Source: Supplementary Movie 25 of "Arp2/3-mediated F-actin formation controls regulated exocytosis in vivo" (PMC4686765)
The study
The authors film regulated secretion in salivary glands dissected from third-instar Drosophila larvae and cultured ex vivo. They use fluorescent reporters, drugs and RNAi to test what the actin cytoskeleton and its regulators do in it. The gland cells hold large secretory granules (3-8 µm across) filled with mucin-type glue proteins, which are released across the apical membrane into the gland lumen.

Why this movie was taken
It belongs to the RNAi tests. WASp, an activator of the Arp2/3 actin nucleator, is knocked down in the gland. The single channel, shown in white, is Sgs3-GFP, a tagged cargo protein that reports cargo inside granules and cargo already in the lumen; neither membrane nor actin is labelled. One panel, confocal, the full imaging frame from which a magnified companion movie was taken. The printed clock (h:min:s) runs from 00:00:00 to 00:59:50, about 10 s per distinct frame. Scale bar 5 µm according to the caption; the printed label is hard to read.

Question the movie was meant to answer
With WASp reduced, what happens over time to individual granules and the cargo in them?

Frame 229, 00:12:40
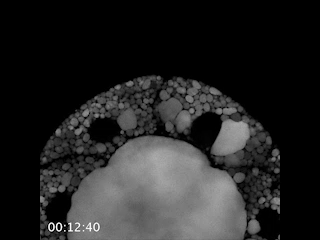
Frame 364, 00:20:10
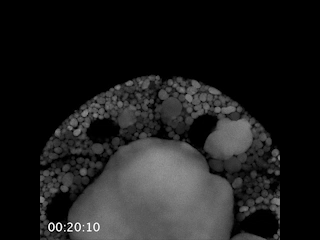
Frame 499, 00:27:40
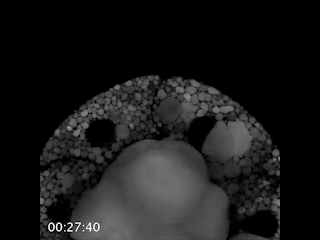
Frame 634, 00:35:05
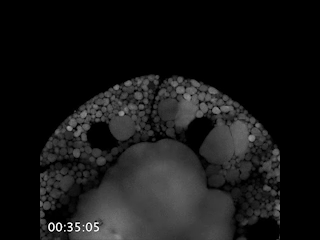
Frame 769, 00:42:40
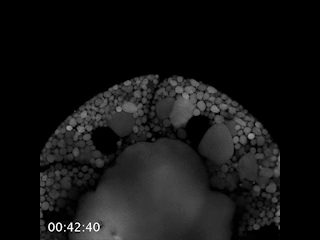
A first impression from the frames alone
The 'largest compartment' may be two successive objects: the original bright body and a dimmer one that enters over the nucleus. At 15:20 the bright body lies wholly on the basal-lateral side of the nucleus. From about 16-20 min a hazy lobe spreads over the nucleus, dimmer at its leading edge. After the dark line appears near 25:30, the dimmer half occupies the lobe's place and the brighter half the original place. The brighter half then narrows and is replaced by ordinary granules by about 42 min. The body followed to the end is therefore probably not the one that grew in the first 10 min. If so, the first body's persistence is shown for about 40 min rather than an hour, and it may have emptied or left the plane. The apparent dimming of one body with the lumen would also partly be a change of object. The alternative is more unusual: one compartment dividing, with one half sealed off while the other keeps diluting.

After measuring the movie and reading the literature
A giant secretory compartment becomes two unequal bodies
In one gland, the largest bright sac is not a single object for the whole hour: a lobe appears beside it at about 16-20 minutes and then fades faster behind a fixed boundary, while the original bright part fades more slowly and is gone from view by about 42 minutes.

When WASp is reduced, glue granules fuse with the apical membrane, swell and are not emptied. The largest such body in this movie looks like one compartment lasting an hour. The first reader suspected two objects. This is one body in one gland, in a single plane without a membrane label, so identity and lumen access cannot be tested here.

At 15:20 one bright body lies beside the nucleus. From about 16 min a hazy lobe spreads over the nucleus and is sharp by 20-21 min. Distant granules hardly change, but those just beneath are displaced, so the movement is local. At 20:00 the fitted step at the future boundary is 0.1 +/- 0.2 grey levels; notches then appear at both ends, and a step grows to 9.6% by frame 561 without moving. Small steps of 1-2 grey levels at frames 245-331, probably shading, warn against reading much into the first percent. The boundary cuts the original footprint, with 45% on the dim side.

If a dimmer object had been covering the bright one after 20:00, originally bright ground should fade more than ground that was always lobe. It did not: 7 of 7 spots in the dim half fell to 0.70-0.77 by frame 481, against 0.90-0.91 for 3 of 3 in the bright half. So that dimming is not a change of object. What drives it is open. The dim half tracked one of three lumen spots closely until about 32 min, then fell more slowly than the lumen; the bright half also faded faster than most unfused granules, so it is not shown to be sealed.

I favour two abutting compartments (about 50%) over partition of one (about 30%): the lobe enters convex and from another depth, and the boundary appears full width, though neck width was not measured. One pair in the Arp2 movie passed through equal brightness and diverged again while its line faded, which shows such a wall can be missed. The shared footprint and absent front speak for partition. The full sequence was not seen again in five movies opened.

Ordinary granules cover the bright half between about 37 and 42 min; emptying and leaving the plane are not separated. It is followed for about 42 min, not an hour.

The paper does not treat this: Fig. 5c stops at 375 s, the companion at 8:15, and the size plots span 90 s. The nearest paper reports more detachment of fused vesicles after Arp3 knockdown, a possible but untested mechanism. What remains is mainly a tracking caution.

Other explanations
(a) One compartment bulges over the nucleus and is then partitioned: about 30%. For: no step at 351-361, 45% shared footprint, no front. Against: boundary looks full width when first seen, without a closing neck (by eye, not measured); halves diverge before a full line is seen. Not excluded.
(b) A dimmer object progressively covering the first in the section during 20-27 min (the reader's version): about 10%. Against: spots always over the nucleus and spots on original ground fell alike (0.70-0.77 and 0.70-0.75), where covering predicts more loss on original ground; the step is stationary once detected. Replacement before 20:00 is not tested by this.
(c) Attenuation, refocus or bleaching giving a false step: about 5%. Against: sharp cleft, stable distant field. For: shading does explain the smooth gradient, and earlier fitted steps of 1-2 grey levels show how shading can mimic a small step.
(d) Other, including two bodies joined by a pore out of plane: about 5%.
Fate of the bright half at 37-42 min (emptied or out of plane): cannot tell; sharp granules over blurred remnants lean to out of plane.

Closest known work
Nearest: PMC10501449 (opened, passages). Same gland and pathway: Arp3 knockdown and Arp2/3 inhibition raise kiss-and-run to 50% and 42% against 23% in wild type; fused vesicles detach and may refuse; pores stall narrow; some BAR-protein knockdowns give compound 'blobs'. It differs in following single vesicles, not WASp loss and not a giant body meeting or dividing from another.
PMC4686765 (source, opened): enlarged fused granules that do not collapse; no account of separation.
PMC10038153 (opened, searched passages): actin coat recruitment; nothing matching.
Left as new: one description of one giant body whose two parts fade unequally behind a fixed boundary, which limits how long it can be tracked. Searches in checks found no report of a giant fused glue compartment partitioning; they cover titles and abstracts only.

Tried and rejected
Whole-body area by threshold leaked after frame 341. First granule ROIs fell on black padding and one correlation returned NaN; replaced. Automatic dark-dip search in the Arp2 pair missed a line visible by eye because of the ROI, so it counts for nothing. Step fits after frame 621 fail because the interface moves. 'Lobe dimmer at its leading edge' rejected as evidence of a second object, since the gradient predates the lobe. Earlier statement that invisible walls are 'ordinary' in these data withdrawn: it rests on one measured pair. Not measured: neck width, relaxation of the early waist.

